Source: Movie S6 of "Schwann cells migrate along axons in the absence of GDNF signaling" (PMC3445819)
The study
The authors explant superior cervical ganglia (SCG, sympathetic ganglia) from mouse embryos (E15.5 to E18.5) onto a rat-tail collagen gel with nerve growth factor (NGF), which supports axon outgrowth. They use time-lapse imaging, a kinase inhibitor and GDNF knockout embryos to test whether the growth factor GDNF has a role in the movement of Schwann cells, the glia of peripheral nerves, along axons.

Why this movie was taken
It shows an explant from a GDNF mutant embryo; a separate movie (S5) shows a control explant. It is a single grey-scale transmitted-light (bright-field) panel with no fluorescent marker, so axons and cells must be told apart by shape and movement. Imaging started on day 4 in vitro, at 37 °C and 5% CO2, one frame every 30 min (146 frames). No clock is printed. The white bar is 100 µm. The exact embryonic age and the position of the field relative to the ganglion are not stated.

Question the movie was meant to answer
How do axons and Schwann cells behave over time in an explant lacking GDNF?

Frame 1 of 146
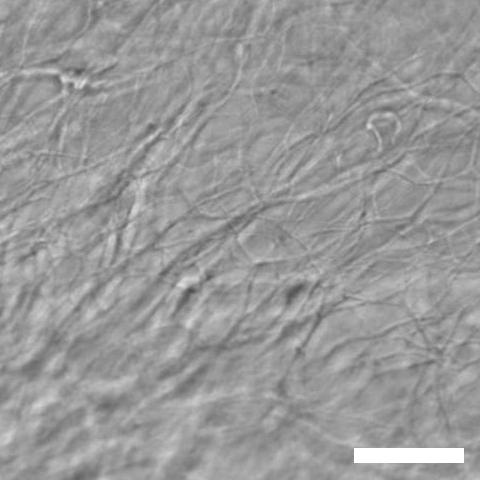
Sympathetic neurons of this ganglion have already laid down a dense axon network on the collagen after four days with NGF, which acts through TrkA to keep them alive and drive axon growth. Many axons have bundled into fascicles that run roughly parallel on one diagonal, while finer axons branch off and cross between them, leaving open meshes of gel. Schwann cells normally leave the ganglion behind the axons and crawl along them as slender, bipolar cells, using the axon surface as track and source of signals. A few thickened, refractile bodies sit on the bundles, some with tapering ends, and are probably such cells, though without a marker a varicosity, fibroblast or dying cell is possible. The blurred, coarsely textured region at the lower left is thicker or out of focus, and may lie nearer the explant.

This embryo lacks GDNF. In other work, GDNF binds GFRα1 and signals through Ret or NCAM, the latter a plausible route in Schwann cells. The test is therefore whether glia still travel normally on axons that NGF can support by itself. Extensive outgrowth shows that GDNF is not essential for axon extension here; one frame cannot yet show Schwann cell motility.

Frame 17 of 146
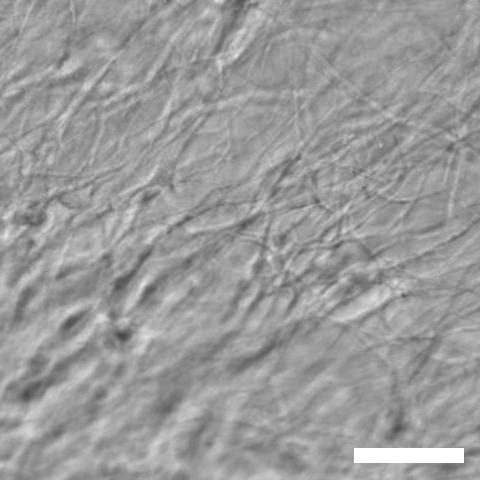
Over these 8 h, cells travel along axons through a network that is itself being rearranged, so loss of GDNF has not left this explant's cells immobile. A stout, tapered cell on an upper bundle appears to advance about 100 µm along it between about 2.5 and 6.5 h, away from the thicker region. A second dark cell enters along the left-hand bundles and covers about 90 µm from 2 to 4.5 h, then gathers and stretches out. A spindle cell among the right-hand axons instead stays nearly in place for the last 4 h. More elongated bodies become visible in the thicker region, by arrival or refocusing. In wild-type explants of this ganglion, cells that follow the axons outward stain for the Schwann marker S100 (PMC3241675), so glia are likely here; fibroblasts remain possible.

The axons persist, yet the long central fascicle loses its smooth course, meshes change shape and the looped fibre disappears, probably through axon adhesion, growth-cone pulling and cell traction. Axonal neuregulin-1 type III supports glial colonisation of these axons, partly through survival and division (PMC3241675), and might sustain movement without GDNF. Reduced speed cannot be judged from one explant.

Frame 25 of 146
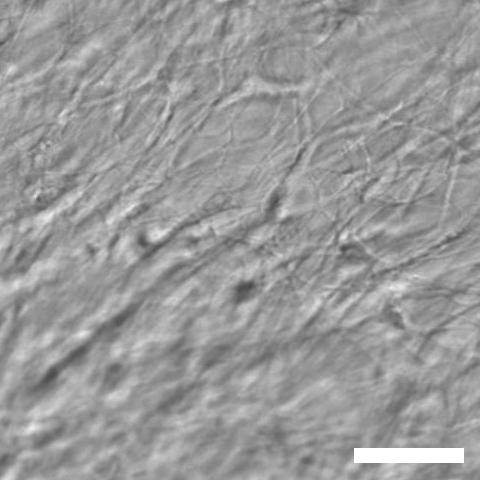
Some cells round up and then stretch out again along the axons, so without GDNF they can still change shape and align with the axon track. In the thicker region a cell swells into a sphere at 8.5 h. By 9.5 h two bodies lie in tandem there, and from about 10 to 12 h they elongate and move from roughly 35 to 90 µm apart along one bundle. Mitotic rounding followed by respreading of two daughters would fit, and embryonic Schwann cells do divide on axons. No cleavage is visible, however, and a neighbouring cell was already close, so two cells meeting and parting is also possible.

The spindle cell that had stayed among the right-hand axons is no longer recognisable by 12 h, having probably moved, flattened or left focus. In the upper mesh, a thin fibre that crosses between axons becomes a thick, web-cornered strand between 11.5 and 12 h. A cell spreading along that fibre would explain the sudden thickening and the webbed corner; bundling of fine axons is less likely but not excluded.

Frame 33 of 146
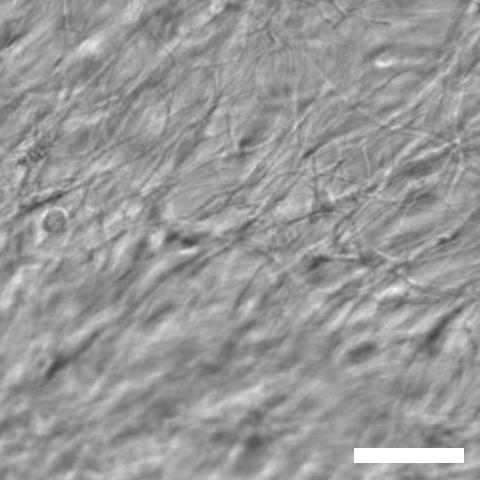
Cells travel far along the axons in these 4 h, so migration in this GDNF-null explant is sustained. The stout cell at the central fork keeps its body in place until 12.5 h, then stretches along an outward-running bundle and advances about 80 µm by 14 h. A body farther along at 16 h, nearly 140 µm from the start, may be the same cell. Stall-then-run movement suggests a leading process gaining grip before actomyosin pulls the body forward. A second cell, on an inner upper bundle, moves more slowly and steadily, about 60 µm outward from 12.5 to 15.5 h.

The web-cornered strand of the upper mesh draws in from its inner end and is a compact refractile body by 13.5 h, as a cell withdrawing its rear would be, and it shifts outward. Whether the body farther out at 16 h is that cell is uncertain.

Near the left-hand bundles, a smooth sphere about 20 µm wide appears by 14.5 h and stays round for the remaining 1.5 h. It could be a mitotic or a dying cell; no division or fragmentation is visible yet.

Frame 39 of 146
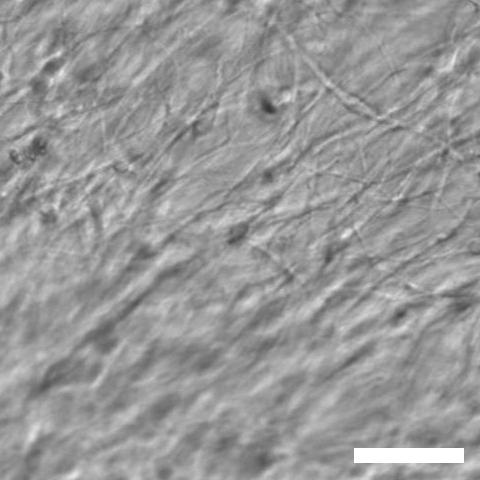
A rounded cell splits in two on the axon network, but at least part of the product fails to settle, so cell gain and cell loss may both be at work. The smooth sphere by the left-hand bundles, about 22 µm wide, is still whole at 16.5 h. By 17 h two adjoining bodies of similar size, each roughly 15 µm across, have replaced it. Such an even split fits cytokinesis better than most apoptotic fragmentation. The cell had been round for at least 2 h, however, which is long for mitosis, and neither body is seen to spread along an axon. A compact dark body stays at the spot from 17.5 to 18.5 h, with a second body beside it at 18.5 h. Division with a poor outcome and death of one cell are both still possible. In wild-type explants of this ganglion, Schwann cell division depends on ErbB signalling (PMC3241675), which does not need GDNF.

Other cells keep changing shape. A broad oval cell in the upper mesh, clear at 17.5 h, is probably the one that is compact at 19 h. Beside it, a thin fibre crossing the main axon direction becomes a thick strand after a small body appears on it at 18 h, either a cell stretching along it or axons bundling.

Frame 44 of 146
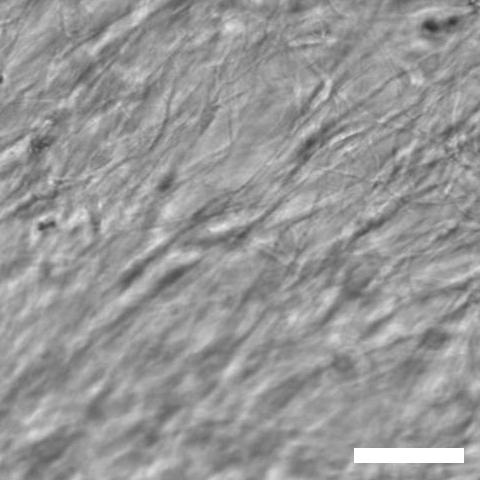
Cells have by now covered much of the outer network: coarse, aligned relief has replaced most of the open meshes among the upper axons, with about 1.7-fold stronger contrast near the outer edge by 20 h than at the start. Fine axon detail there stays sharp, so cells and thicker bundles arriving is a better explanation than focus. The thick strand crossing the main direction is still clear at 19.5 h, fades by 20 h and is lost as a continuous strand by 21 h, as a stretched cell withdrawing or axons separating under tension would be. A refractile, tapered body nearby at 21 h cannot be linked to it securely.

A compact body near the outer edge advances roughly 60 µm between 20 and 21.5 h, so rapid movement remains possible without GDNF. Two bodies lie side by side there at the end; division or two cells meeting could explain this. By contrast, two spindle cells in the thicker region barely advance.

Near the left-hand bundles, a granular cluster shrinks. A dense round body sits exactly where the sphere split at 17 h, has not spread, and becomes two-lobed at 21.5 h. It is probably a dying product of that cell, so loss may accompany division.

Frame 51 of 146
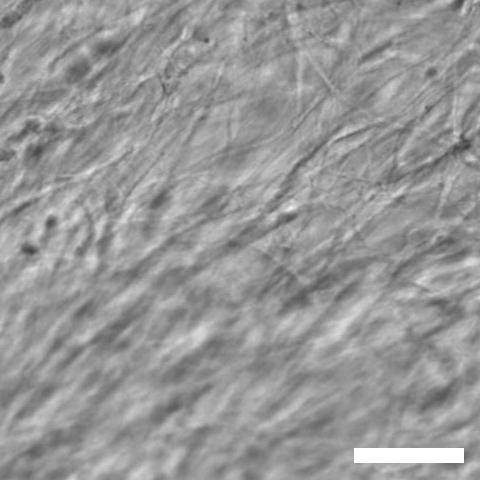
A cell makes one of the fastest clear runs of the movie here, so directed movement does not need GDNF. Among the outer upper axons at 22 h, a compact body sends a thin leading process ahead along a fibre. The body follows by about 40 µm within half an hour, reaches about 80 µm by 23.5 h as a small dark body, and then stops. A process that grips the track before the body is pulled up behind it is a familiar form of glial migration.

Other cells turn over without clearly dividing. A smooth-rimmed sphere about 20 µm wide on the right is distinct at 22.5 h and gone by 23 h; mitosis, detachment or a focus change would look similar. The side-by-side bodies near the outer edge become one compact body by 22 h, which lingers at the field margin, so two cells overlapping, or one leaving view, is likelier than division. By the left-hand bundles, the two-lobed dense body is round again by 22 h, then two small bodies are seen by 24.5 h, about 30 µm apart at 25 h. Their small, dense form fits remnants better than spreading daughters. The thick body on the central bundle has gone, leaving a slender fascicle.

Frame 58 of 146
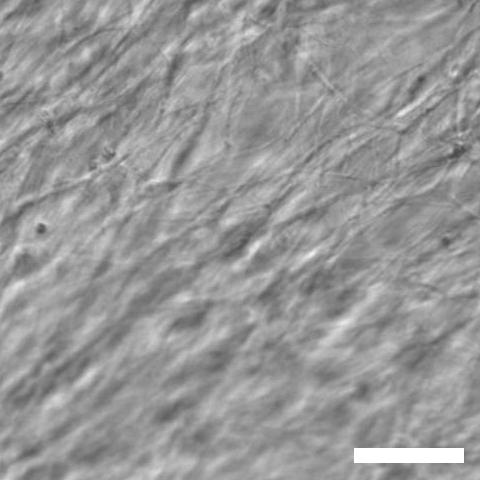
Cells on the central bundle alternate between gathering into a stout body and stretching out, so axon-guided movement continues without GDNF. A thick spindle stands out there at 26 h, is longer and slimmer by 27 h and is gone by 27.5 h, leaving axons behind. It probably moved on or flattened; a broader body seen nearby at 28.5 h cannot be linked to it. Among the upper axons, a faint spindle lies outward of a compact dark body by 27.5 to 28 h. At 28.5 h the spindle is thick and about 40 µm long, while a smaller dark trace stays at the inner end. One cell moving its body forward into its process would fit, but two cells are also possible.

The two small dense bodies near the left-hand bundles never spread. They stay about 30 µm apart until 27 h, close to about 20 µm, appear within or beside a shared oval outline at 28 h, and only one remains distinct at 28.5 h. This argues against living daughters and for dying remnants. A cell may be carrying or engulfing them; embryonic satellite glia clear neuronal corpses in dorsal root ganglia (PMC6987110), but uptake is not shown here.

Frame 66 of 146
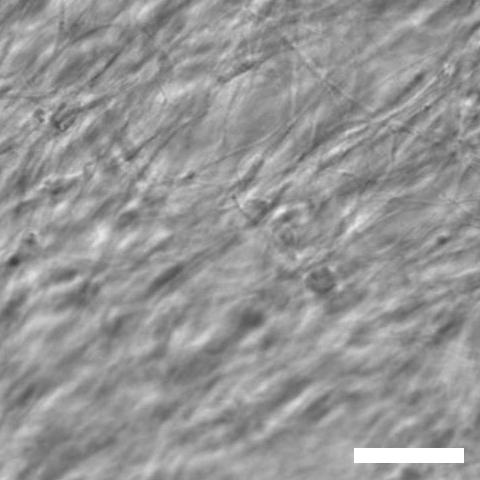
A cell among the upper axons travels outward over the whole interval, while cells on the central bundle stop and round up. The upper spindle slides along its fibre by about 45 µm between 28.5 and 31.5 h, becoming short and blunt as it goes. A granular, slim spindle lies about 55 µm farther out by 32.5 h and is probably, not certainly, the same cell. Gradual advance with a trailing fibre left in place is what axon-guided glial migration looks like, here without GDNF. Thick strands that crossed nearby have gone, leaving thin axons, so they were probably stretched cells that moved on or withdrew.

On the central bundle a compact body is distinct from 30.5 to 31 h and changes shape with little advance. Nearby, a dense body at 32 h becomes a sharp-edged, granular sphere roughly 25 µm wide by 32.5 h, with irregular looped outlines between the two. The sphere could be entering mitosis, but the loops could also be blebbing or retracting membrane, so division, detachment and death all remain open.

The small dense body by the left-hand bundles persists almost in place, giving no evidence that it has been digested; a second dense body is distinct beside it at 32.5 h.

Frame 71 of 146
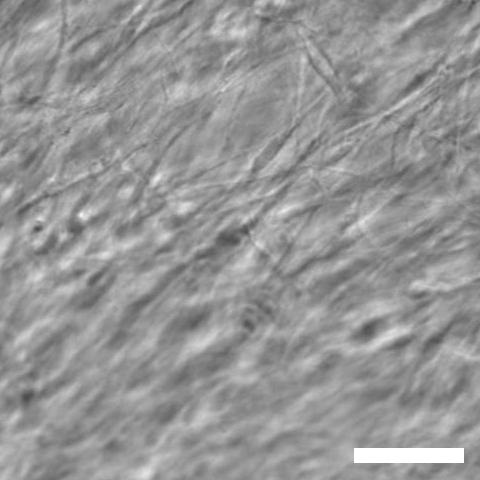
A cell probably divides by the left-hand bundles, so proliferation goes on without GDNF. A sphere about 25 µm wide is distinct only at 34.5 h. By 35 h two bodies of similar size flank its place, about 30 µm apart along the axon direction. The brief rounding and even separation fit mitosis, although dark spindles lay close by beforehand and one of the bodies could be an older cell. The small dense remnant beside them persists. On the right of the central bundle, the granular sphere is replaced by two unequal, adjoining bodies at 33 h, both unrecognisable by 33.5 h; division there is possible but unproven.

Other cells switch between compact and stretched forms. On the central bundle a spindle lengthens by 34.5 h, then gathers by 35 h into a stout body where a thin cross-fibre joins; drawing in its rear while its front is held at the junction would explain the shape. Among the upper axons, a probable single cell goes from rounded to spindle between 34.5 and 35 h, advancing about 30 µm. Another becomes a thick strand along a fibre crossing the main direction, so cells probably use side branches as tracks too.

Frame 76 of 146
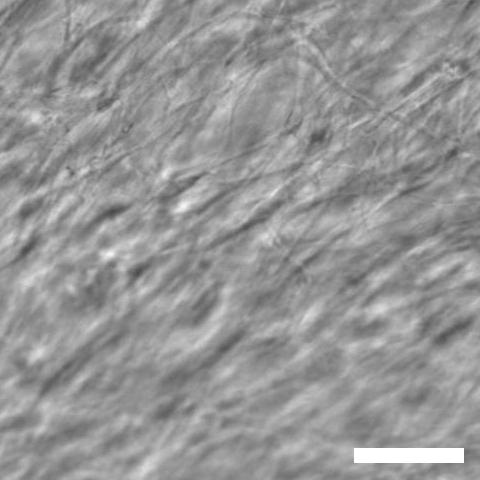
Cells near the left-hand bundles settle back onto the axons, strengthening the case that the 34.5 h sphere divided. Already by 35.5 h the two bodies that flanked its place give way to a long slim spindle on the outer side and a shorter, stout one on the inner side, both aligned with the axons. By 36 h they lie about 75 to 80 µm apart, and both are slim spindles by 37.5 h. Respreading daughters would look like this; one caveat is that a dark cell had lain inward of the sphere earlier.

The small dense remnant is no longer stationary: a probable match shifts outward about 60 µm. A moving cell or axon bundle may carry it, although a small motile cell would look similar.

On the central bundle, the stout cell shrinks and is gone by 36 h; a slender spindle occupies nearly the same place by 37 h, either the same cell respreading or a newcomer. Among the upper axons, a spindle probably contracts into a compact body by 37.5 h. The thick cross-strand thins and lengthens to meet an outward bundle, as a stretching cell might, still without GDNF.

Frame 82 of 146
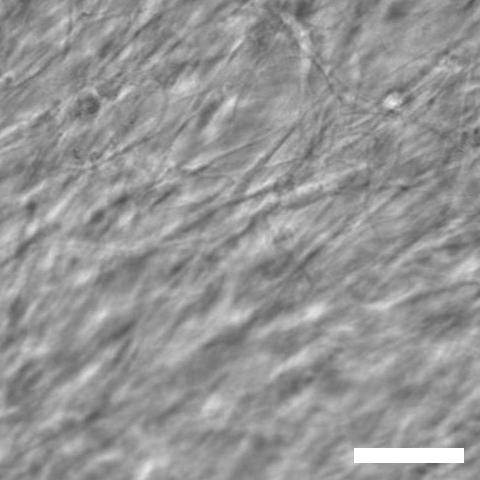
A cell deep in the thicker region shows another way of moving along axons without GDNF: it gathers itself forward. Its spindle body, about 100 µm long at 37.5 h, draws in from the rear while its outward end stays nearly in place. The body's centre therefore shifts about 35 µm outward by 38.5 h, and then it stalls, staying compact and clear until about 40 h. This fits rear release and actomyosin contraction against a held front, although defocus blurs the ends.

Among the upper axons, the thick cross-strand loses its link to the outward bundle. By 39 h its thick part has shortened, and by 40.5 h only thin fibres bridge that gap, which supports a stretched cell withdrawing. A refractile round body about 15 µm wide appears near the former junction at 40.5 h. It could be a rounding, detaching or dying cell.

A granular sphere about 22 µm wide also becomes distinct by the left-hand bundles at 40.5 h. Mitotic entry is possible, but the granular look also fits death.

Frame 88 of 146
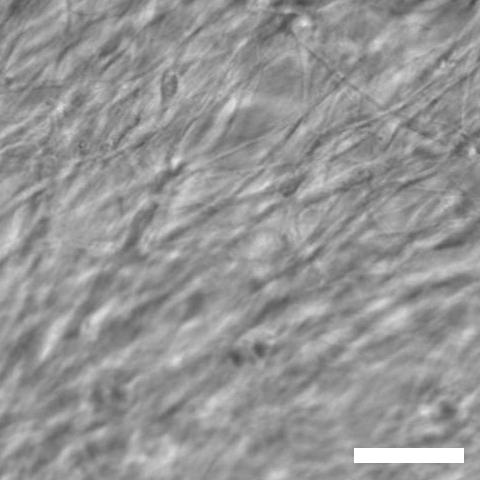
Cells near the outer edge come and go around the crossing fibre, but no clear reversal can be read from them. A dark body sits at the field margin at 41 to 41.5 h. At 42.5 h a round body about 18 µm wide appears some 40 µm inward, beside the crossing fibre, while another dark body still lies near the first place. At 43 h a thick, bent process joins the two positions, and by 43.5 h only the outer one remains distinct. Two cells touching and separating, or one cell stretched between two grips, would both fit.

The upper cross-strand cell keeps withdrawing: by 43.5 h a compact refractile body sits at its inner end, and a thin, straight, probably taut fibre is left behind. The refractile round body has gone by 41 h, fate unknown.

The granular sphere by the left-hand bundles is a broader, blurred oval at 41 h and is lost by 41.5 h without identifiable daughters. About 75 µm away, a tapered oval cell appears by 42.5 h and stays put, becoming smoother. Toward the thicker region, two spindles line up in tandem by 43.5 h. Paired dark bodies also appear there, but several at once suggests refocusing as much as division.

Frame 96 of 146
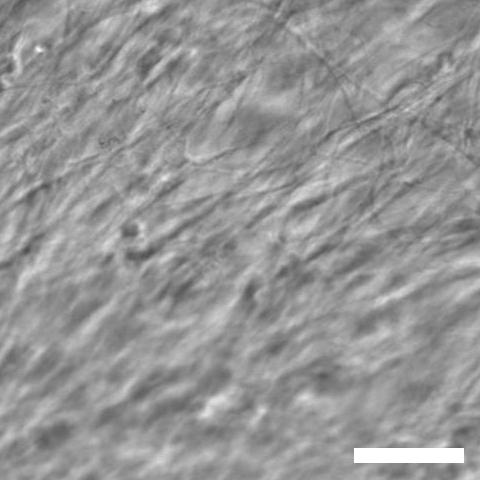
A cell very probably divides here, so proliferation continues in this GDNF-null explant. By the left-hand bundles, the tapered oval cell becomes a smooth sphere about 21 µm wide at 44 h. At 44.5 h two adjoining bodies of equal size, each roughly 16 µm across, lie in its place, and both have gone by 45 h. Oval, sphere and equal pair follow one another in an hour, as mitosis and cytokinesis would, and no dense remnant is left. The daughters probably flattened onto the axons, but I cannot trace them.

Of the two tandem spindles, the inner one shortens by 44 h into a compact body, which stays put until 46 h. At 47.5 h a round and a curved body lie there about 20 µm apart, so division or a second cell arriving are both possible. Near the outer edge, two dark bodies sit side by side at 45 h; half an hour later a thick strand lies along the crossing fibre, perhaps those cells stretching out.

The taut cross-fibre has meanwhile bent and now meets the main bundle farther inward, probably because cells withdrew and tension redistributed. The paired bodies seen at 43.5 h in the thicker region did not persist, which leaves division there unsupported.

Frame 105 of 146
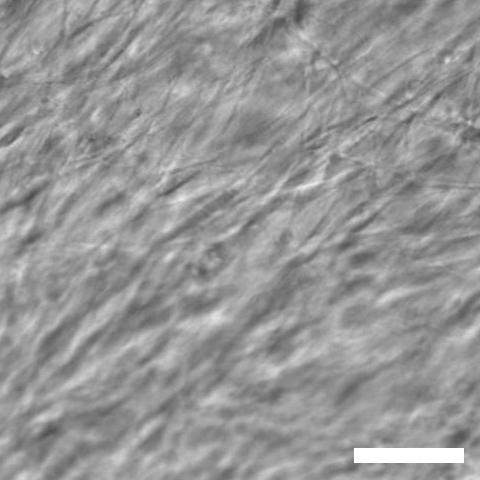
Cells near the left-hand bundles continue to change shape and settle on axons without GDNF, and the tissue around them keeps shifting. An irregular, looped outline at 48 to 49 h has gone by 50.5 h, and a dark spindle lies almost in the same place until 52 h. One cell may have blebbed or rounded and then respread, but a newcomer would look similar. Of the round and curved bodies seen at 47.5 h, only one elongated body remains at 48 h, so division there stays unsupported.

The crossing fibre runs straight across the main bundle again by 49 h, which implies tension. Cell-like bodies gather at its upper end from 50.5 h, and by 52 h it is branched there. Below the main bundle, a web-cornered body probably pulls on several fibres.

In the thicker region, a granular cluster is distinct only at 50.5 h; another appears farther outward at 52 h. Both resemble fragmenting cells, although drifting debris is possible. Longer, parallel strands there suggest stretching cells or axon bundling, with focus contributing.

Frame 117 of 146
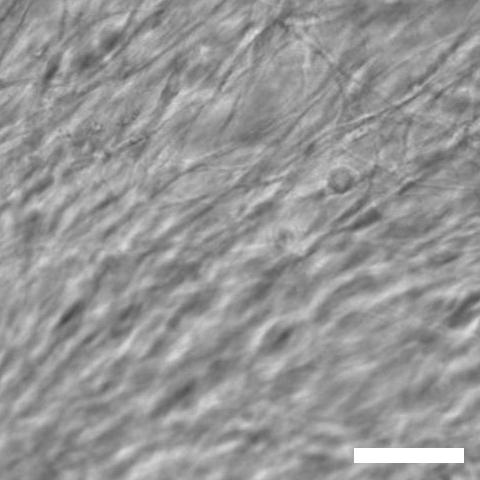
A cell below the main bundle rounds up, probably for division, while a web-cornered neighbour lets go of its fibres. The neighbour's angular body persists until 56 h, is a smaller oval at 56.5 h and is gone by 57 h. A second, flatter oval body lies about 25 to 30 µm away from it by 54.5 h and is still there when the corners vanish. It becomes clearer at 57.5 h and is a smooth sphere about 23 µm wide at 58 h. The sphere therefore probably comes from this second cell, not from the web-cornered one. The crossing fibre, straight at 53 to 54 h, bends toward the main bundle farther inward by 58 h, as expected if traction on it changed.

A bright round cell sits at the crossing fibre's upper end only at 57 h, too briefly to interpret. Inward of the sphere, a stout tapered cell stays put from 55 to 57 h. A small ringed body nearby, probably an out-of-focus remnant, never moves.

The granular cluster is lost by 53 h. By 58 h, compact or spindle bodies line up with axons in the left-hand bundles and the thicker region, though arrival and refocusing are hard to separate.

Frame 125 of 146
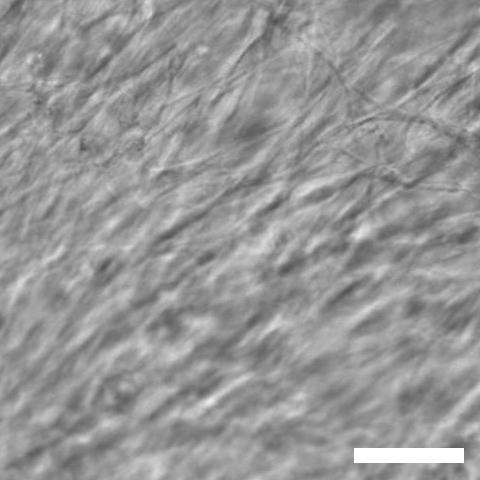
The smooth sphere below the main bundle divides, so cells still proliferate late in this GDNF-null explant. By 58.5 h two bodies lie along the axon direction on either side of its place. At 59 h they are two ovals about 30 µm apart. By 59.5 h the inner one is a slim spindle whose thin process runs to a small dark body at a junction of several fibres, the last trace of the outer one. Flat cell, sphere, equal pair and respreading within 2 h is the course expected of mitosis, although the outer daughter's fate is unclear.

Around that spot the fibres rearrange: by 60 h the crossing fibre appears to continue past the main bundle as an outward arc, kept to 62 h. Release of the rounded cell's grip may have redistributed tension.

In the thicker region, a broad oval cell stays nearly in place while widening, and loses its outline by 62 h. Another compact body, clear at 59.5 to 60 h, is slimmer by 60.5 h, probably stretching. Looped, granular outlines appear there by 61.5 h, with a second at 62 h. They may be blebbing or dying cells, although refocusing could reveal them. No long outward run is traceable here.

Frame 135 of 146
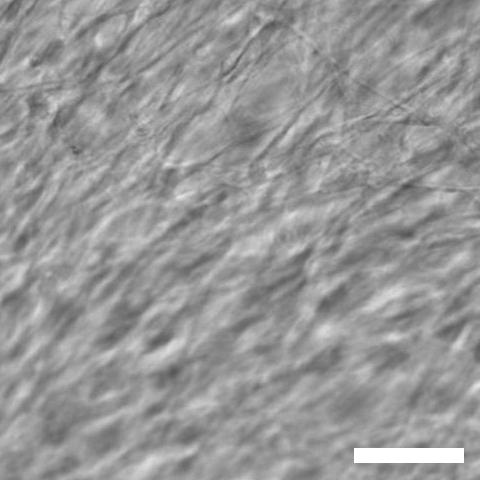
Cells in this GDNF-null explant still lengthen and change girth along axons, but mostly near where they already are. In the upper mesh, a strand ending inward in a small bulb at 64.5 h thickens into a refractile rod about 70 µm long by 66 h, then thins to a dark outline by 67 h without clear advance. A cell filling out and flattening again between two anchored ends would fit, although axons bundling or a focus shift could contribute.

The outward arc of the crossing fibre lasts to 64.5 h, then is replaced by a shorter, nearly straight segment by 65.5 h, so tension probably redistributed again.

In the thicker region, the looped granular outlines are lost by 63.5 h. A compact oval body becomes distinct near the place of one of them by 66 to 67 h, but I cannot link them, so neither death nor recovery is shown. By the left-hand bundles, a dark cell takes a hooked outline at 63 h, then slims by 63.5 h. A small dense body, probably a remnant, barely moves.

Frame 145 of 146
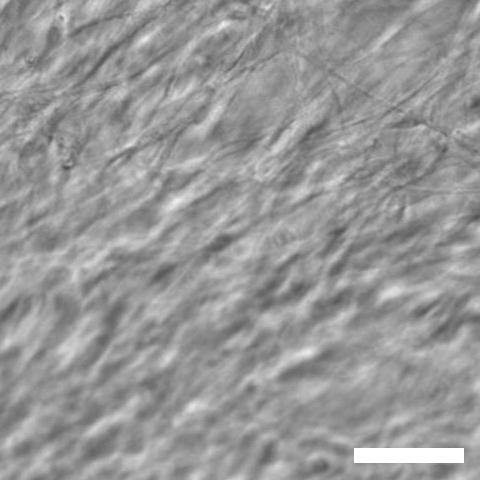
Cells in this GDNF-null explant are still stretching and gathering along the axons at 72 h, but the tissue is settling: its pattern changes less per half hour now than at any earlier stage, and no long outward run can be traced. A spindle on the central bundle lengthens to roughly 75 µm by 68.5 h and is no longer distinct by 69.5 h, having probably flattened or moved. On the inward side of the mesh, a refractile body distinct at 68 to 68.5 h disappears, and a thick strand about 100 µm long lies nearby from 70.5 h. A stretched cell or bundled axons could form it. A refractile, rod-like body also persists along a mesh bundle from about 69 h.

In the thicker region, the compact oval body fades by 70.5 h without identifiable daughters. Another dark spindle becomes distinct then and barely advances.

Axons persist throughout without GDNF, presumably on the NGF supplied. Crowding on a filled network would be enough to slow its cells, so the late quiet need not reflect the missing factor; the movie alone cannot show whether cells are slower or less directed than controls.

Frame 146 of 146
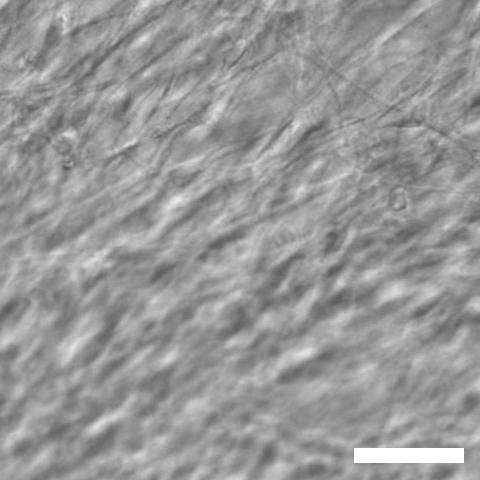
Cells here still change shape within a single half hour, so at 72.5 h this GDNF-null explant remains active, although no cell makes a traceable run. Below the crossing fibre, a small, sharply ringed oval body, roughly 15 by 20 µm, becomes distinct where only a faint dark streak lay before. A cell rounding up there would fit, but a detaching or dying cell, or one coming into focus, would look similar, and the movie ends before its fate is known.

The refractile rod on the mesh bundle thins and loses the loop at its inner end, as a flattening cell might. On the central bundle a dark spindle appears longer and slimmer in nearly the same place. Near the outer edge, a looped outline hanging from the crossing fibre is gone and the fibre runs on smoothly, perhaps because a cell or side branch released it.

The axon network itself is intact, and the small remnant by the left-hand bundles stays put.

